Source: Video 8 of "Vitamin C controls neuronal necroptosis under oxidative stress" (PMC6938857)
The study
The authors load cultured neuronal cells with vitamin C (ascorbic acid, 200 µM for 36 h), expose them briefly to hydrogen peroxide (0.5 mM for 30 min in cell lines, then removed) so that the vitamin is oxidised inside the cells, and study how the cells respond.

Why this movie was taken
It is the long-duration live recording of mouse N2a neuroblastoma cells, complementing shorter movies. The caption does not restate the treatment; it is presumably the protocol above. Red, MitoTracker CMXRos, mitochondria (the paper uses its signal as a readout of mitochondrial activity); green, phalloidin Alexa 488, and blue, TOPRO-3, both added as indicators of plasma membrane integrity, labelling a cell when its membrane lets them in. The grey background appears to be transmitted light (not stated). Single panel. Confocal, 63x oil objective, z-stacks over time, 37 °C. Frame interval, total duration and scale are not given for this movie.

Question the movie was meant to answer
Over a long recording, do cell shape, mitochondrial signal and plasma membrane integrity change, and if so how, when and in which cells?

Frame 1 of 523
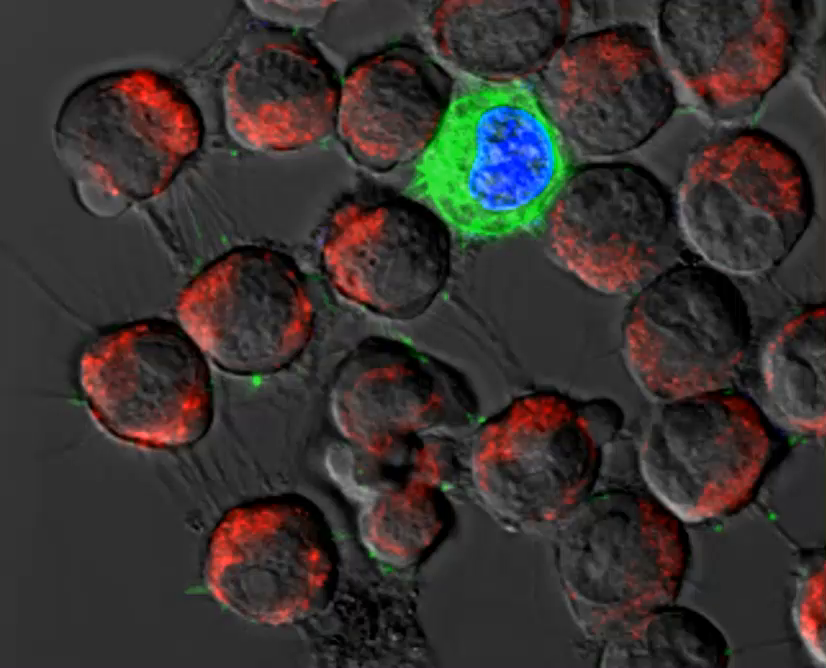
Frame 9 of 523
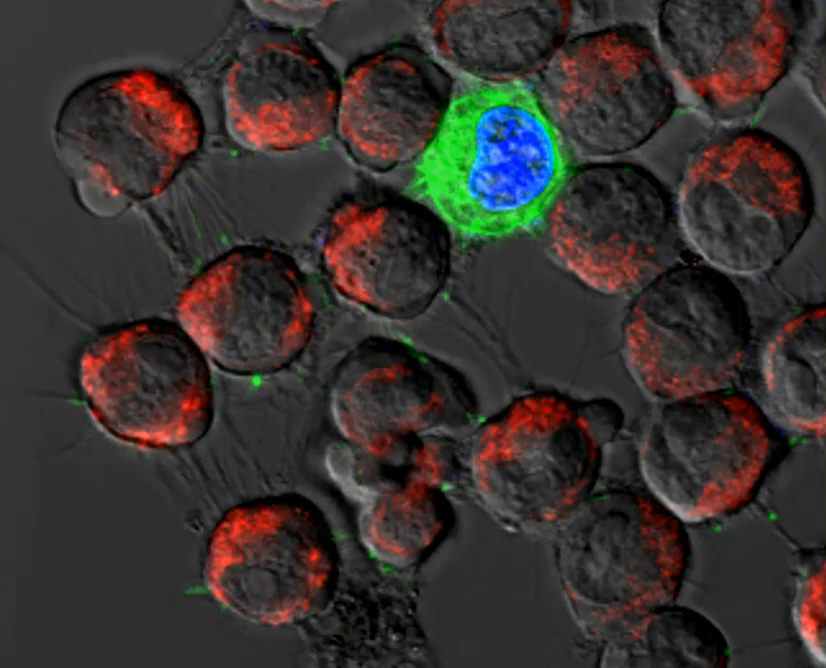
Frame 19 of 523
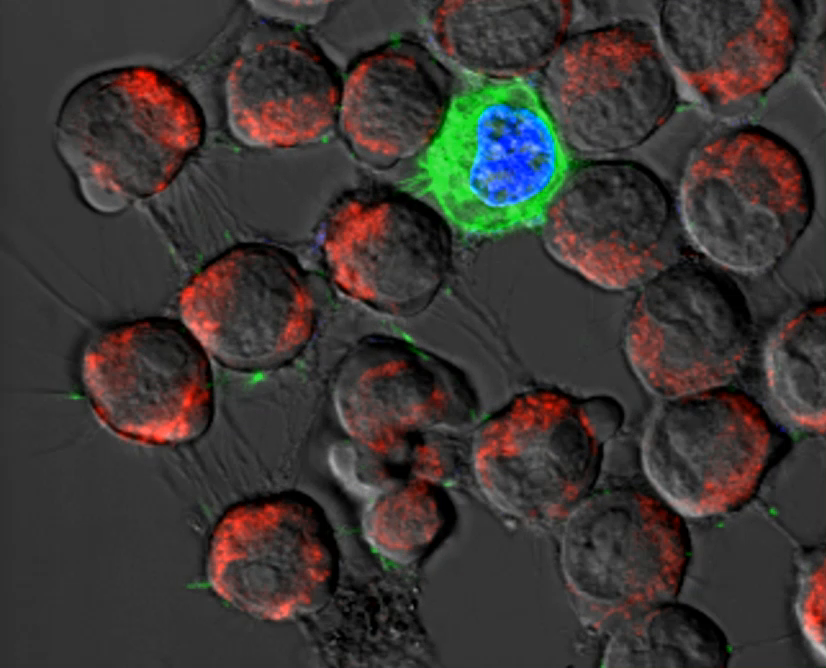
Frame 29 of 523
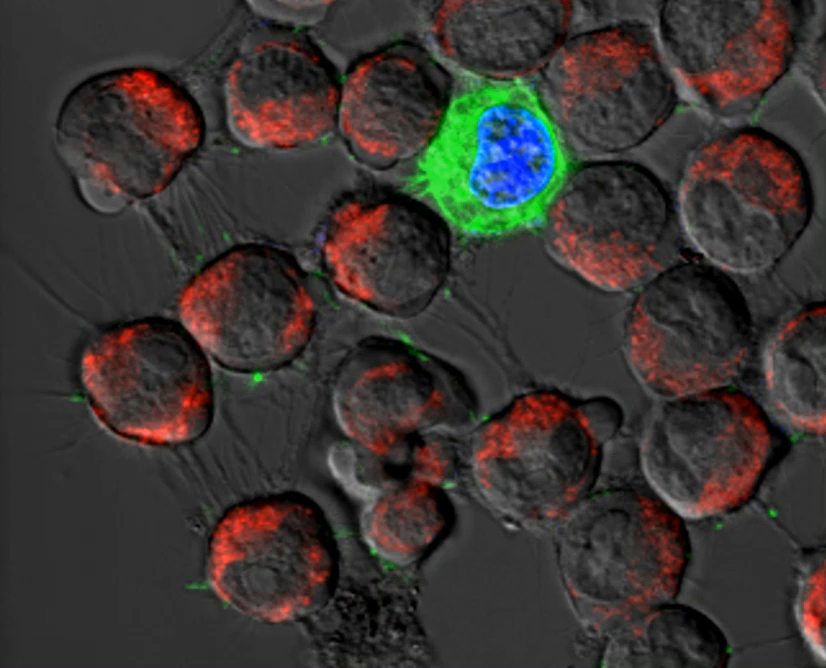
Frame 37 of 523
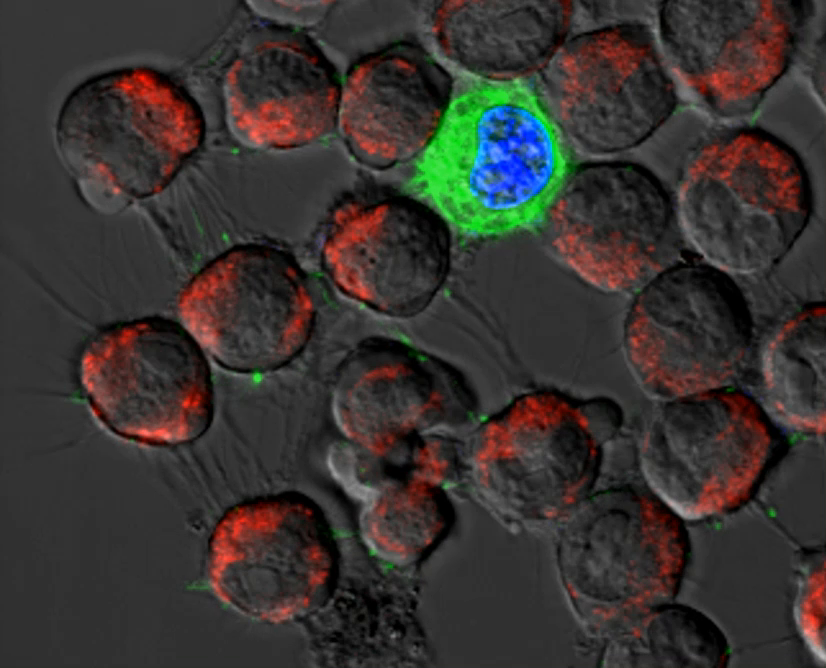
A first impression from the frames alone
Balloons rise where a bleb or clear cap already sat, suggesting a lasting weak spot in the cortex. Seen: the outermost cell starts with a bleb on its outer lower side, which flattens into the outline. Its giant balloon then emerges from about the same side (about 311-341). The cell beside the lobed cluster starts with a small bleb on the side away from the cluster, and its balloon rises there at about 445-474. The inner cell has a thin smooth cap on the side where its balloon appears at about 385-415. Established: blebs form where membrane detaches from the actin cortex. Inference: the early injury may leave a persistent local defect in membrane-cortex attachment, and later osmotic swelling reopens it. The resting bleb would then predict the balloon site long before any dye enters.

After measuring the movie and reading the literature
Two dying cells balloon near earlier bulges
In two of five ballooning mouse nerve-tumour cells, the big bubble that swells out near the time of membrane failure rose close to a small bulge present when filming began, while the other three had no early bulge, so a lasting weak spot is possible but untested.

The tests this claim needs were not possible here: blind scoring of many cells, a cortex marker, and full z-stacks. What follows is a count in one displayed plane.

Five N2a cells throw out a visible balloon around the time their membranes fail. Two of the five had an early bleb on the same side; three had none. In the outermost cell a bleb flattens as the cell swells, and roughly an hour later (inferred from Fig. 5F) a balloon emerges 10 degrees away. A vacuole beside the balloon's base, probably the one first seen in the bleb, argues against large rotation. This is the only case of a flattened bleb, 1 of 1. In the cell beside the lobed cluster the offset is 19 degrees, but the bleb persisted to about frame 356 and merged into a clear cap over the whole right side before the balloon rose. It does not test reopening of a healed site. The inner cell had a faint cap, never a bleb, and ballooned there.

Two cells omitted by the first reader count against a bleb being needed. The left-edge cell ballooned leftward beside a retraction fibre with neither bleb nor cap in plane; the bottom cell developed a cap and ballooned from it.

Other movies do not settle it. In mmc7, 0 of 2 ballooning cells zoomed had an early bleb. In mmc8, at most 4 of about 10 show an earlier knob, bright tip or patch near the later balloon; I did not score these, and others swell elsewhere or from unmarked membrane.

For the two bleb cells chance agreement is P=0.013 on a full circle but 0.048 or 0.10 when only 180 or 120 degrees of edge is free, before correcting for hindsight.

The best reading, about 50%, is that swelling gathers organelle-poor cytoplasm in a cap at a permissive free surface; this cap is clear in 3 of 5 cells. Position and order are seen. Osmotic drive and cortical weakness are untested, and phalloidin cannot show actin in intact cells. A lasting defect is about 15%.

The source paper reports bubbles before membrane failure and shows this field in Fig. 5F, without relating site to earlier blebs in the passages read; Fig. S6A was not opened. The nearest paper opened explains blebs by weakened cortex that normally re-forms within minutes. What remains is a small anecdote.

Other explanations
1. Lasting local membrane-cortex defect left by the early bleb, about 15%. For: 10 and 19 deg offsets; the vacuole in the outer cell argues against large rotation; up to 4 possible unscored matches in mmc8. Against: 2 of 5 cells only, 1 of 1 for true healing; 3 of 5 balloon without a bleb; 0 of 2 in mmc7. No cortex label; phalloidin here is an entry dye and cannot show actin in intact cells.
2. Coincidence within limited free perimeter plus hindsight selection, about 25%. For: P=0.05-0.10 with 180-120 deg arcs. Against: the cap cell adds agreement, though a cap is not a bleb.
3. Focal-plane effect, about 10%: one plane is shown, and out-of-focus bulges occur in the left-edge and middle cells. Against: the outer bleb and young balloon are both sharp.
Drift is not the cause: hand-read cell centres moved about 13-23 px between the paired frames and each bearing uses its own centre. Repeated frames do not change positions.

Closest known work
Nearest opened: PMC5709380 (passages): blebs grow by pressure where the cortex is weakened over a critical size; cortex normally re-forms within minutes and the bleb retracts. Same: weak-cortex logic. Differs: no dying cells, and no site memory after retraction in the passages read.
PMC5532237 (opened, a check, passages): bleb sites in Dictyostelium follow cell geometry; an F-actin scar is left behind. Differs: migrating cells.
PMC5752838 (opened, a check, passages): review; necroptotic explosive rupture and ESCRT-III shedding of damaged membrane as bubbles. Differs: no site prediction.
PMC6938857 (opened; source): bubbles before failure; no site prediction in what I read.
PMC9037949, PMC4255193: search abstracts only.
Left as new: only the anecdote that one flattened bleb (1 of 1) and one persistent bleb lay within 10-19 deg of a terminal balloon.

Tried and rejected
Early bleb as a necessary step: rejected, 3 of 5 cells balloon without one. Mitochondria-poor side as a strict rule: rejected by the left-edge cell and mmc7's right-hand cell, which swells where its mitochondria had been. Bottom cell as a non-ballooning control: first looked balloon-free, stronger contrast showed a balloon. Lobed cluster: bulges throughout, no balloon or dye by 519; not scored because it may be a different kind of dying cell, but if counted it goes against bleb predicting balloon. mmc8: a cell with a thick basal membrane cap put its bubble elsewhere, another ballooned from membrane without an earlier bleb, and knobs on a paired cell never enlarged. Right-hand survivors: no protruding bleb that later ballooned was seen.

